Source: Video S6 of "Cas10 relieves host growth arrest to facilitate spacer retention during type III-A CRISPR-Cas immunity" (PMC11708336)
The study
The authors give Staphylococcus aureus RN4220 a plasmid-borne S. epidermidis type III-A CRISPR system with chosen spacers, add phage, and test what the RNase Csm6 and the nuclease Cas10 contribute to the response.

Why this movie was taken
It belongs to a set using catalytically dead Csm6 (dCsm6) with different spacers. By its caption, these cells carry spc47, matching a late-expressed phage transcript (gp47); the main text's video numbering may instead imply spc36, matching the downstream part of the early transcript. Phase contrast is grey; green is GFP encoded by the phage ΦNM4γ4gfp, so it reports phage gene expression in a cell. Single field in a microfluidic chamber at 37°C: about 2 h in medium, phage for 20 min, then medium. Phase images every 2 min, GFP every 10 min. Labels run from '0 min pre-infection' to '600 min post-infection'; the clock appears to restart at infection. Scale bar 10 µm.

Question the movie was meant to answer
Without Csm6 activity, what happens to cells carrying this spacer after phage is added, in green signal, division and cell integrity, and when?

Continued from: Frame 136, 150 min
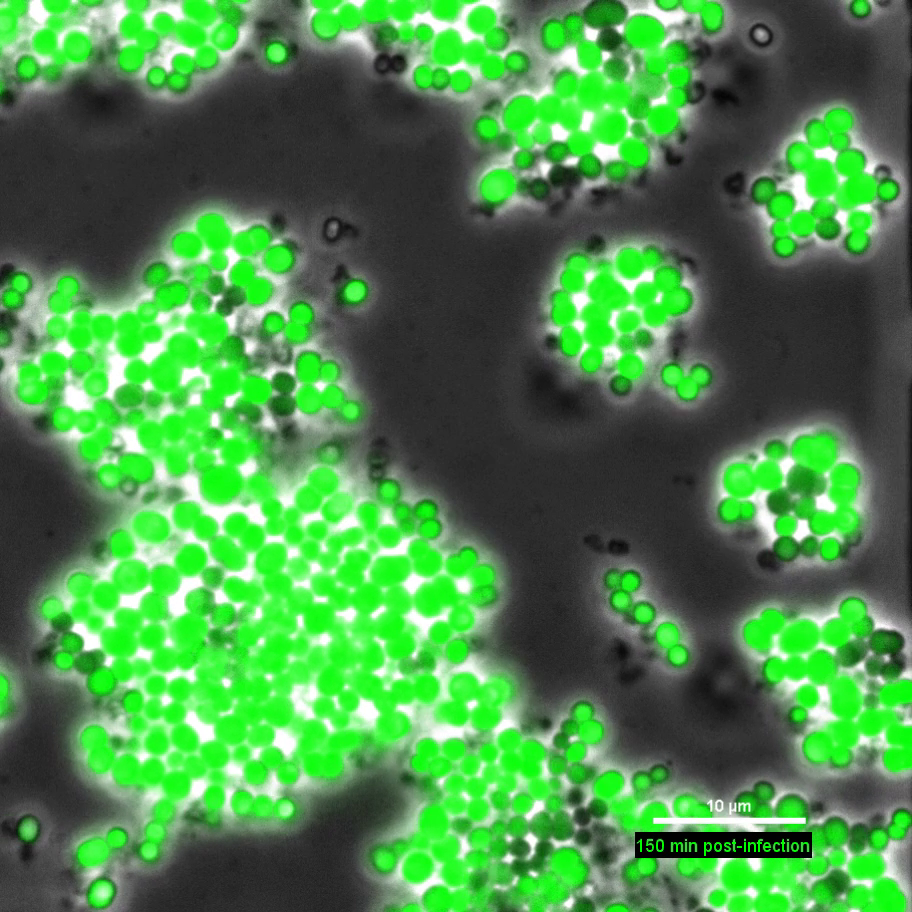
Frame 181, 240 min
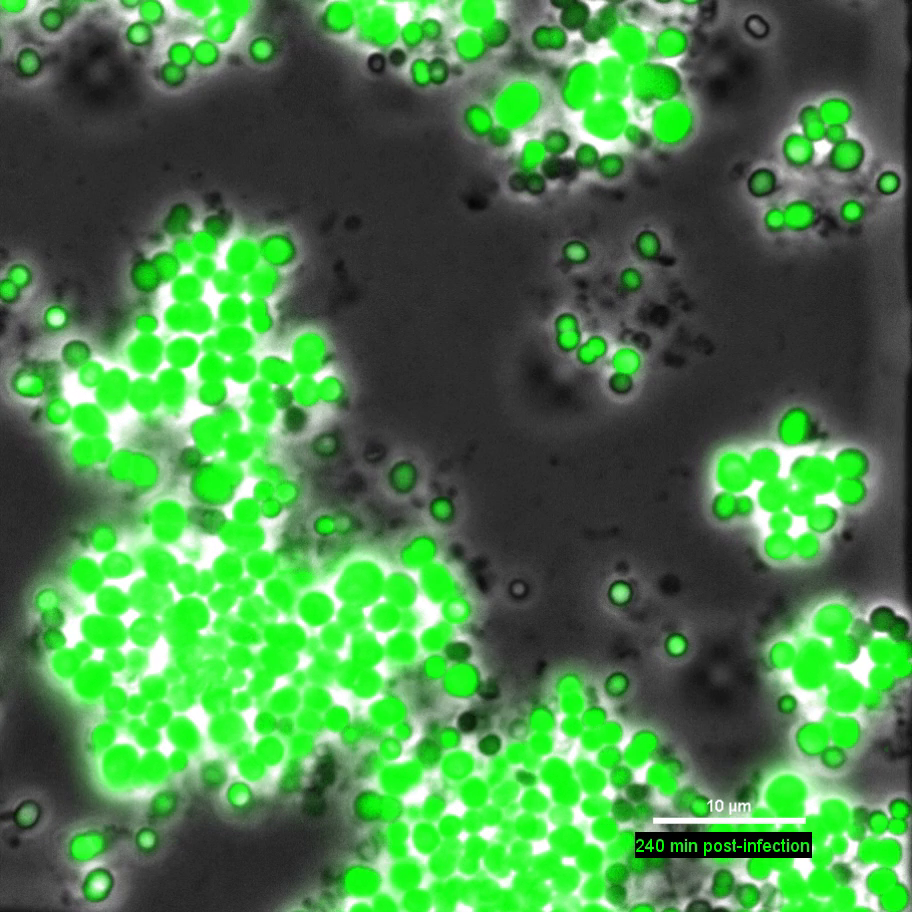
Lysis now outpaces growth, so the population is shrinking: with Csm6 dead, Cas10's DNase has not rescued most infected cells. Total phage-encoded GFP peaks at about 160 min and then falls as cells burst. The central cluster hollows out from about 180 min, is broken into scattered cells by 210 and by 240 is mostly ghosts and debris around a handful of GFP-positive cells. The compact cluster at upper right follows mainly after 196 min, and the sparse elongated group is down to two cells. Gaps also open where the large bottom cluster meets its neighbours, probably through both lysis and loss of attached cells.

The last GFP-poor refuge fails too: the bottom-edge core stays partly dark through 196 min, then mostly expresses GFP by 210-240, consistent with phage released nearby reaching shielded cells.

Many cells remain intact hours after first expressing GFP, and some in the upper cluster have swollen markedly. Probably they make mass without dividing, their DNA damaged by Cas10 or their division disrupted by phage. GFP cannot show whether phage still replicates inside them, so persistence is not recovery.

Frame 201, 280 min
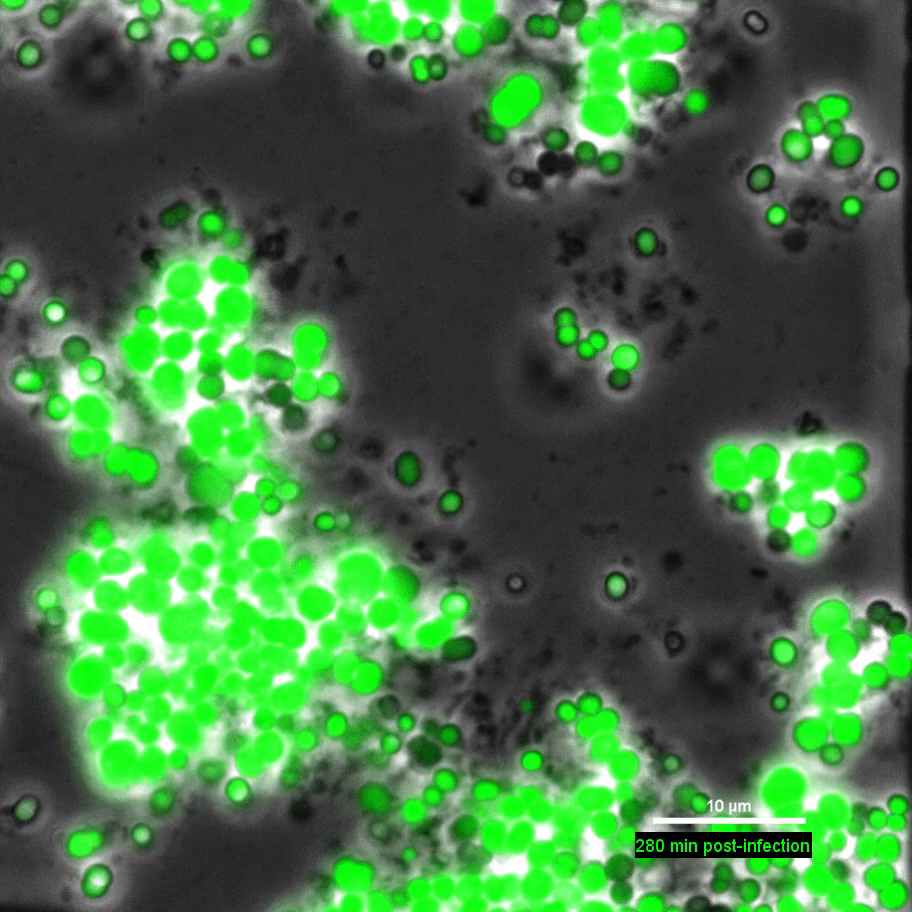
The bottom-edge cluster, the last to turn mostly GFP-positive, is now being destroyed, so its late infection brought delay rather than protection. From about 254 min its margin beside the large cluster gives way to dim cells and debris, and by 274-280 the gap has spread into its upper interior while deeper cells remain intact. Locally released phage could drive this spread, though many of these rim cells were infected earlier.

Elsewhere losses remain scattered: the right-edge cluster's top cell collapses by 266 min, the upper-right cluster loses several swollen cells, and the upper left-hand cluster loses its outer shoulders. One isolated coccus loses its GFP by 280 but leaves a pale ghost, showing rupture rather than detachment. A few large cells dim while keeping an outline, perhaps leaking before collapse.

Much of the large cluster persists, enlarged and GFP-rich, but no group regrows. Cas10 may prolong infection in these cells, without visibly restoring division.

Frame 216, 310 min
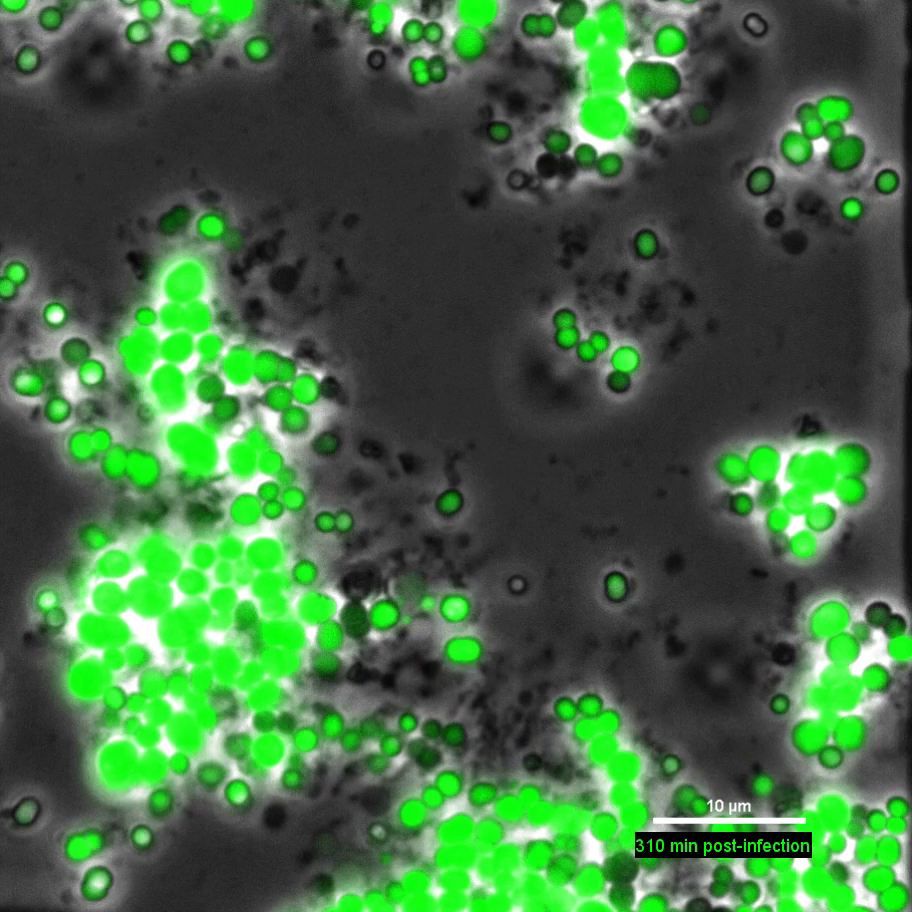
Swelling has not protected infected cells: some of the largest now rupture, so their long survival mostly meant delayed death. The giant bright pair beside the upper-right cluster collapses into dark debris by 290 min. Enlarged cells on the left cluster's upper right side follow by about 300, and by 310 the very large cell on the large bottom cluster's right flank is gone, as is the giant cell near the lower-right corner. Loss of both GFP and cell body indicates envelope failure rather than phage clearance.

Phage lysis enzymes probably break the wall, perhaps after Cas10 slowed the programme; prolonged growth without division could also weaken it. The large cluster's right arm breaks into scattered cells and ghosts, though its core stays packed and GFP-rich.

Size does not fully predict fate: several huge cells remain, while some small ones are lost. The small central group holds steady without dividing. A large cell in the upper-right cluster, dimmer than its neighbours since about 210-220 min, stays phase-dark and is pinching into two lobes, so constriction is not wholly blocked in it, and its low GFP cannot be put down to a burst envelope. No group regrows.

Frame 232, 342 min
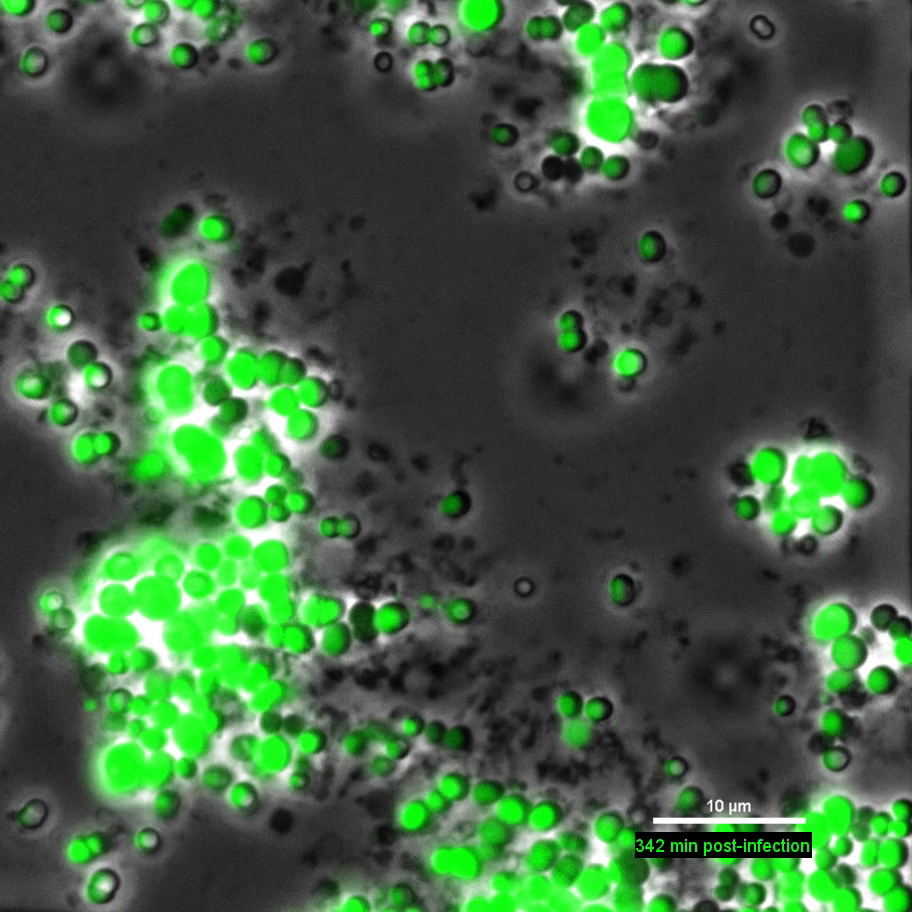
Lysis is now breaking up groups that had held together, still with no sign of regrowth. The arm rising from the bottom-edge cluster loses most of its cells between 310 and 320 min, leaving debris and a few GFP-positive cells, about half of which are gone by 342. Neighbours dying this close together contrast with the earlier scattered losses. They may share an infection time, or one rupture may expose the next cell to phage and lysis enzymes.

The small central group was only delayed: its dim lowest cell is a ghost by 330, and its middle pair fails one after the other by 340. Large cells also fail in the lower-right cluster around 326-332 min and on the big cluster's left flank by 342, while rim cells of the right-edge cluster lose their GFP, leaving dark remnants.

Much of the big cluster and the upper-right cluster's swollen cells, including the dim two-lobed one, persist. Cas10 may be delaying their lysis, but their persistence does not show phage clearance.

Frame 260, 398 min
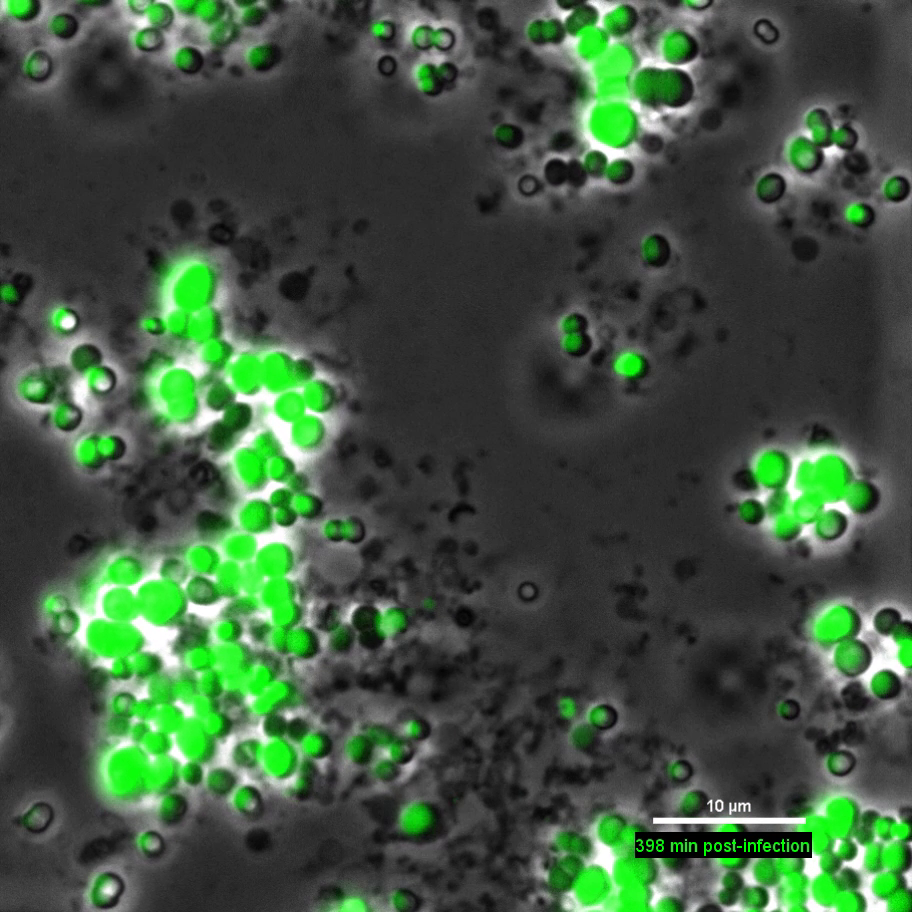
The bottom-edge cluster's surviving left half is now destroyed, the biggest loss in this interval. Its upper rim starts to fail by about 352-360 min, by 388 mainly a short chain is left there, and by 398 one GFP-positive cell stands in granular debris. That debris argues for lysis more than detachment, and the front runs through adjacent cells, as expected if released phage or lysis enzymes reach neighbours, though shared infection timing could do the same.

Rupture elsewhere is abrupt or drawn out. The giant cell between the left and large clusters vanishes within 10 min, while two small cells at the end of the large cluster's lower-right arm fade from about 352 to 380 before disappearing, perhaps leaking first. Cells that stay intact also lose roughly a fifth of their GFP over this hour, probably to bleaching or slow protein loss, so fading alone does not prove a leak.

The large cluster is no longer spared inside: by about 360 min one of its interior cells has become a dim, granular body. The rest of its core, the compact cluster near the right edge and the dim two-lobed cell persist. No group regrows, so Cas10 without Csm6 appears at best to postpone death here.

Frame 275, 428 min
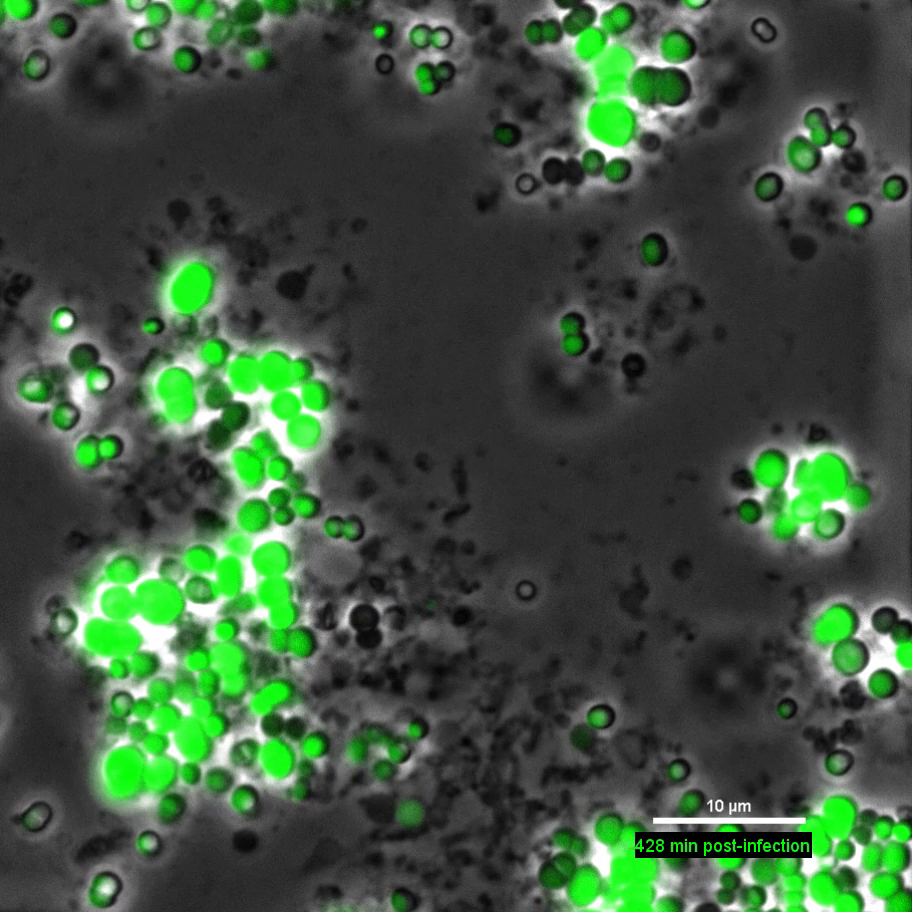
Lysis continues cell by cell, slower than when the bottom-edge cluster fell, and still without regrowth. Several cells lose GFP by 400 min: the brightest of the small central group and the outer cell on the large cluster's right arm both leave dark, rounded remnants. Abrupt loss of GFP with a remnant still in place indicates leakage through a breached envelope, rather than detachment or phage clearance.

The gap in the large cluster's upper interior widens by 410-420 min as another cell beside it breaks down. Above, the two small cells beneath the left cluster's giant cell fail one after the other between about 400 and 420 min while the giant holds, so contact with dying neighbours does not ensure prompt lysis. The bottom-edge cluster's lone survivor has dimmed sharply by 420 min and loses its dense body, probably leaking.

The swollen cells that remain do not visibly recover. The two-lobed cell shows a line between its lobes, suggesting a septum, but the halves neither separate nor grow. Cas10 damage or incomplete phage development could explain this stalled state; GFP cannot tell which.

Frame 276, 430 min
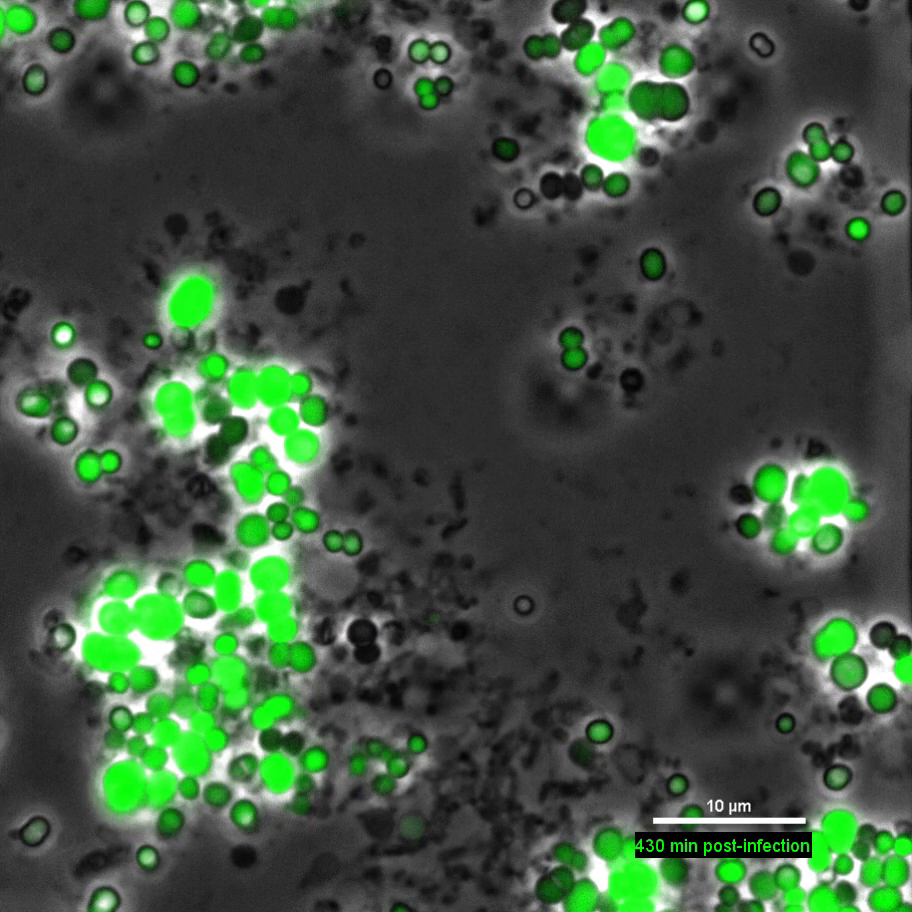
Cell loss continues at the same slow pace, and the surviving infected cells neither divide nor change size visibly. This is the first GFP sample since about 420 min, so differences in signal accumulated over roughly ten minutes rather than two.

The small cell bridging the left and large clusters, already losing its dense body over the preceding minutes, has now lost its GFP and left only a small pale remnant. The bottom-edge cluster's lone remnant is fainter still, which supports the earlier reading that it was leaking. In both, protein escaping through a breached envelope is more likely than phage clearance, because intact, non-dividing neighbours lose only a small part of their GFP in the same time.

Most other cells, including the swollen giants, the remaining small central pair and the dim two-lobed cell, keep most of their GFP. Their envelopes are therefore probably still largely sealed, but this does not show whether they contain active phage or DNA already cut by Cas10.

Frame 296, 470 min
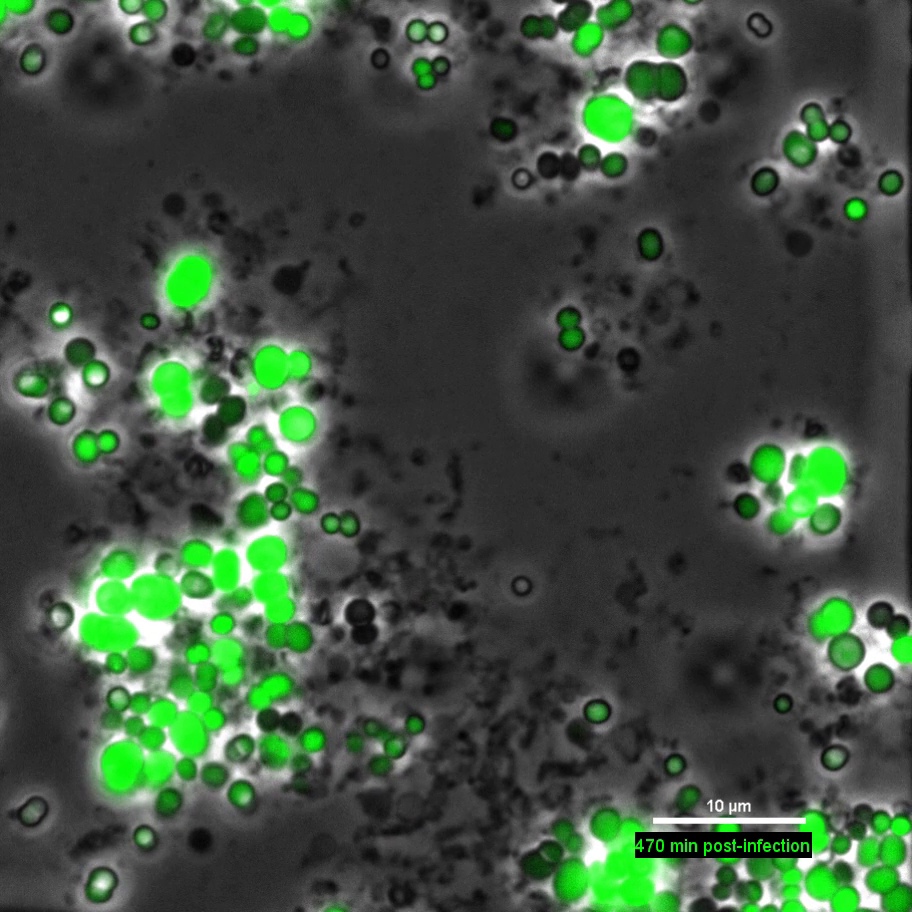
The left cluster's swollen cells are now failing, so infected cells that held together for hours are still on a path to lysis. Two neighbours on its right flank disappear by 440 min, and the small cell at its top loses GFP by then and is a dark remnant by 460. By 470 the large cell in its upper row has burst into dark debris, intact only minutes earlier, while the giant touching it stays dense and GFP-rich. Contact with a dying neighbour therefore still does not force immediate lysis.

The upper-right cluster loses the two bright cells above its giant by 440 min, and a cell in the upper-left group loses its GFP by 460 but leaves a dark body, indicating a breached envelope rather than phage clearance. A larger cell linking the left and large clusters dims but keeps its outline; since intact survivors fade too, this need not be a leak.

The dim two-lobed cell, the small central pair and most of the large cluster persist without regrowth. Cas10 may have stalled the phage programme there, but no recovery is visible.

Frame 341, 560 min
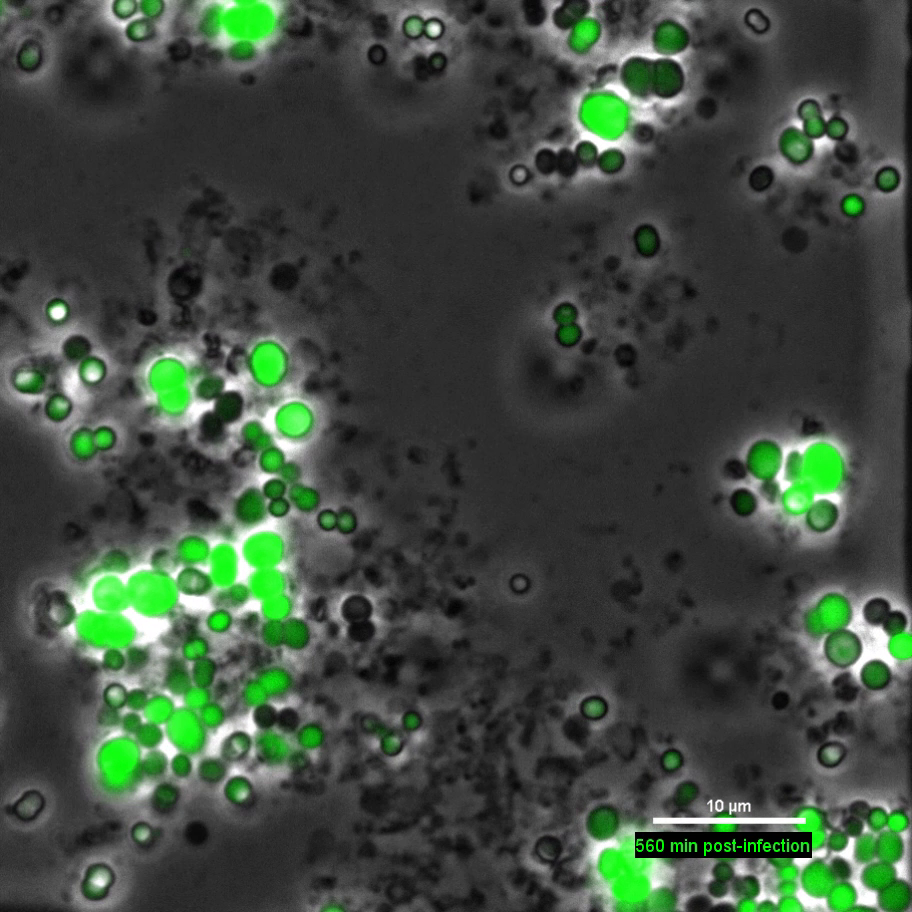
Infected cells are still dying one at a time, even those that held together longest, and none resumes growth. By 480 min the left cluster's large lower cell is a dark remnant and a pale, failing cell inside the large cluster is gone. The giant cell standing alone above the left cluster is still GFP-rich at 520 min but a dark remnant by 530: an abrupt envelope failure. Nearby, a small cell attached to another giant disappears between 500 and 516 min while that giant survives, so size and contact still do not set the order of death.

Other cells lose GFP more quietly. One on the large cluster's upper rim has lost most of it by about 500 min while its outline remains, which fits leakage. The bottom-edge group beside the scale bar loses its left-hand cells, leaving a GFP-poor remnant.

The two-lobed cell, the small central pair and most small survivors keep their size but fade together, by about a third over these 90 min. Such uniform dimming fits bleaching or slow protein loss without new synthesis to replace it, rather than individual leaks or clearance. Without Csm6, Cas10 may have stalled phage lysis in some of them, perhaps by damaging DNA, but retained GFP shows neither viability nor clearance.

